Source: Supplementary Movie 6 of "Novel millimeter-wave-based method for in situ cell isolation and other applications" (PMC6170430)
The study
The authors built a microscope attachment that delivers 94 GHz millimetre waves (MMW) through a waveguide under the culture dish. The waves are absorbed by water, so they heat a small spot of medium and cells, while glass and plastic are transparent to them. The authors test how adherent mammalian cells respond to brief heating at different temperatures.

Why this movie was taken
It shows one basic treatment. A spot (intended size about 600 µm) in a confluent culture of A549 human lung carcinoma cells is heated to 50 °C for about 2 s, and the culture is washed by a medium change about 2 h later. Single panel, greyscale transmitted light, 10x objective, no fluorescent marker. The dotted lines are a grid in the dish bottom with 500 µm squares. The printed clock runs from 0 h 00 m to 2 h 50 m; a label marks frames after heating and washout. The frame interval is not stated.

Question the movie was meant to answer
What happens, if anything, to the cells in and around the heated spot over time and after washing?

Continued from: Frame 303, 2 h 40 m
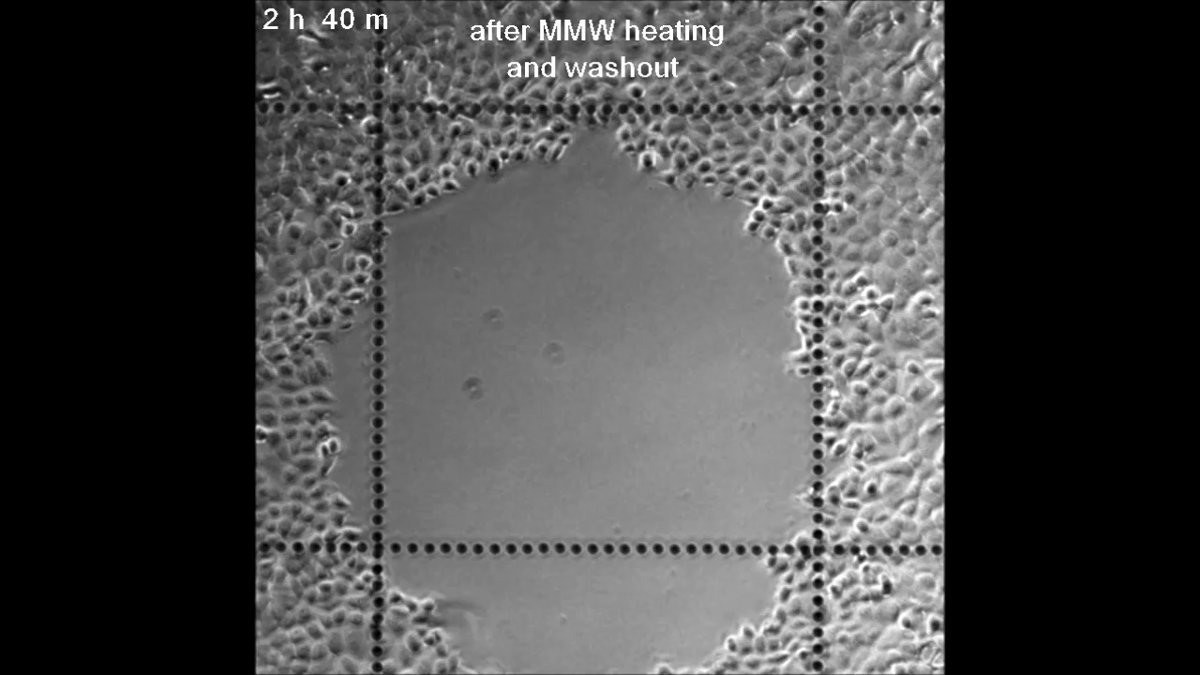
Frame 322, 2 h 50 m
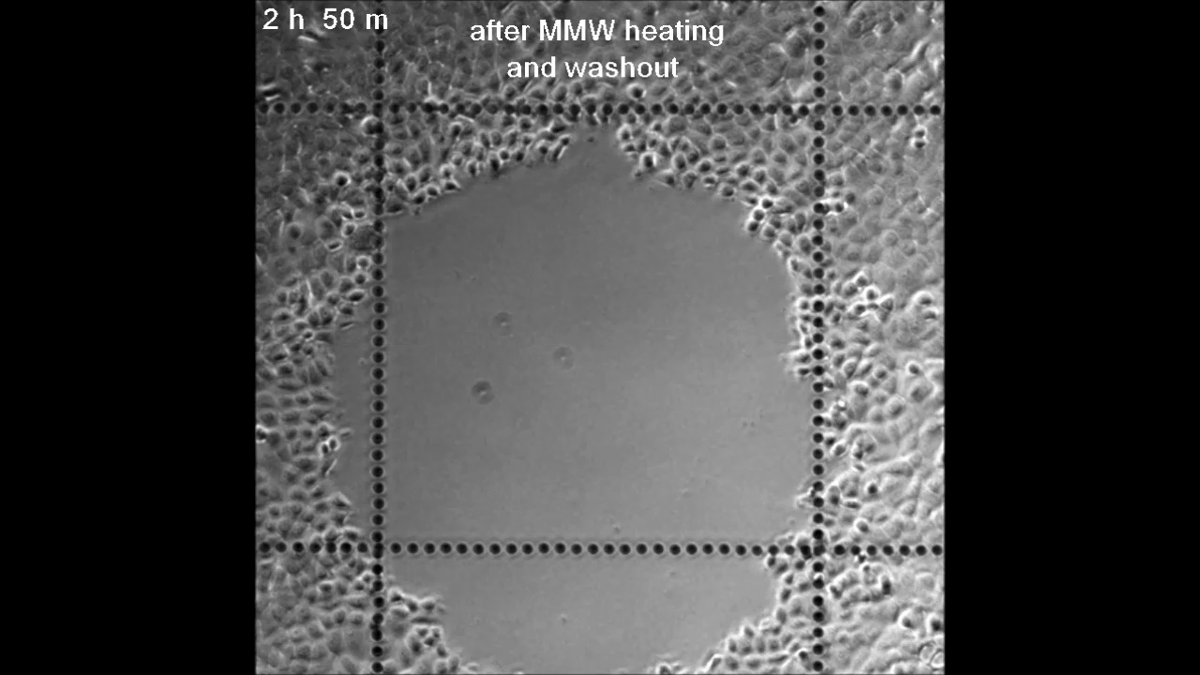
The surviving A549 cells keep their grip on the dish after the wash, and the cleared area neither grows nor visibly closes over these 10 min, its visible size changing by only about 1%. The edge cells hold nearly the same positions, including the small spur on the right, so the loss was confined to weakly held cells. A curled wisp at the lower left edge is gone by 2 h 45 m, probably a remnant of torn sheet or membrane.

Faint fringes along the upper edge could be the first thin lamellae, but they are too slight to call migration. Epithelial cells in scratch wounds usually advance over hours, so this interval is too short to judge repair, and many edge cells remain compact, perhaps from sublethal heat.

Well outside the ring, at the upper right, the cell that had rounded up by about 2 h 19 m becomes two small, touching round bodies in the same place. Half an hour of rounding followed by a clean split makes division the likeliest reading, though blebbing remains possible; if so, this cell completed mitosis after the treatment and the wash. Whether the detached cells were dead remains unanswered.

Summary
An A549 sheet stays flat while integrin adhesions and cadherin junctions balance actomyosin tension. A pulse of about 2 s at 50 °C upset that balance, and the consequences unfolded over hours. The sheet looked intact until 4 min. By 11 min, after heating, cells across the field looked compact and strongly rimmed. By 16 min this was already splitting: outer cells began to flatten, while cells in a disc of about 620 µm sharpened further. Ring cells rounded up through 56 min and pulled apart from about 1 h 16 m. One opening grew from 1 h 26 m, ever more slowly; a slit along the upper arc, visible by about 1 h 56 m, widened steadily to 2 h 34 m as margin cells drew away from a stationary interior. Interior cells kept their packing throughout, though their borders became speckled. Probably the margin could still contract, whereas the hotter interior could not. Between 2 h 34 m and 2 h 40 m, the wash removed the interior and most of the ring, exposing the dish, along with loose round cells elsewhere. The surrounding sheet held, and the gap neither grew nor clearly closed by 2 h 50 m.

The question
The movie answers the question clearly for adhesion and partly for cell fate. Heated cells change shape within minutes but stay in place for over two hours; margin cells round and separate, and washing then clears the spot. The key frames are 0 h 00 m (intact), 0 h 16 m–0 h 56 m (zones), 1 h 46 m and 2 h 34 m (gaps, interior still present), and 2 h 40 m–2 h 50 m (cleared). Flat cells farther out survive the same wash attached, and one probably divides, so the loss of the sheet is local. The cleared area is about 540 µm wide and at least 600 µm long, reaching the lower field edge. Without a viability marker, death is unproven, and 10 min is too short to judge regrowth: in the study's own A549 gap-closure movie, the gap shrinks only about 7% in 5 h and about half in 16 h.

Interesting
1. Margin cells round up while interior cells stay spread, yet the interior washes away. Morphology may therefore mislead: mild heat leaves contractility, stronger heat slows or abolishes it and weakens adhesion. The pattern is clear; the cause is a guess. In the study's long-term 50 °C movie of a sparser culture, central cells also stay spread longer, but round up over about 3 h and mostly remain round to 16 h, so interior rounding may only be delayed. Test with temperature mapping, propidium iodide, ATP and vinculin imaging, and myosin inhibition by blebbistatin, which should reduce margin rounding.

2. Gaps keep widening for more than an hour after heating, and along the upper slit only the margin side moves. Living margin cells may pull slowly away from a passive, still-seated interior. Confidence is moderate, as few gaps were followed. Test with traction-force and E-cadherin imaging, or laser cuts across the margin.

3. The wash leaves a notch where cells had looked less rounded, while some compact cells nearby remain. Junctions may have dragged sound neighbours away, or these cells had hidden damage. Confidence is low, because the detachment was not captured. Test with fast imaging during controlled flow, calcium chelation before washing, and viability staining of the recovered cells.

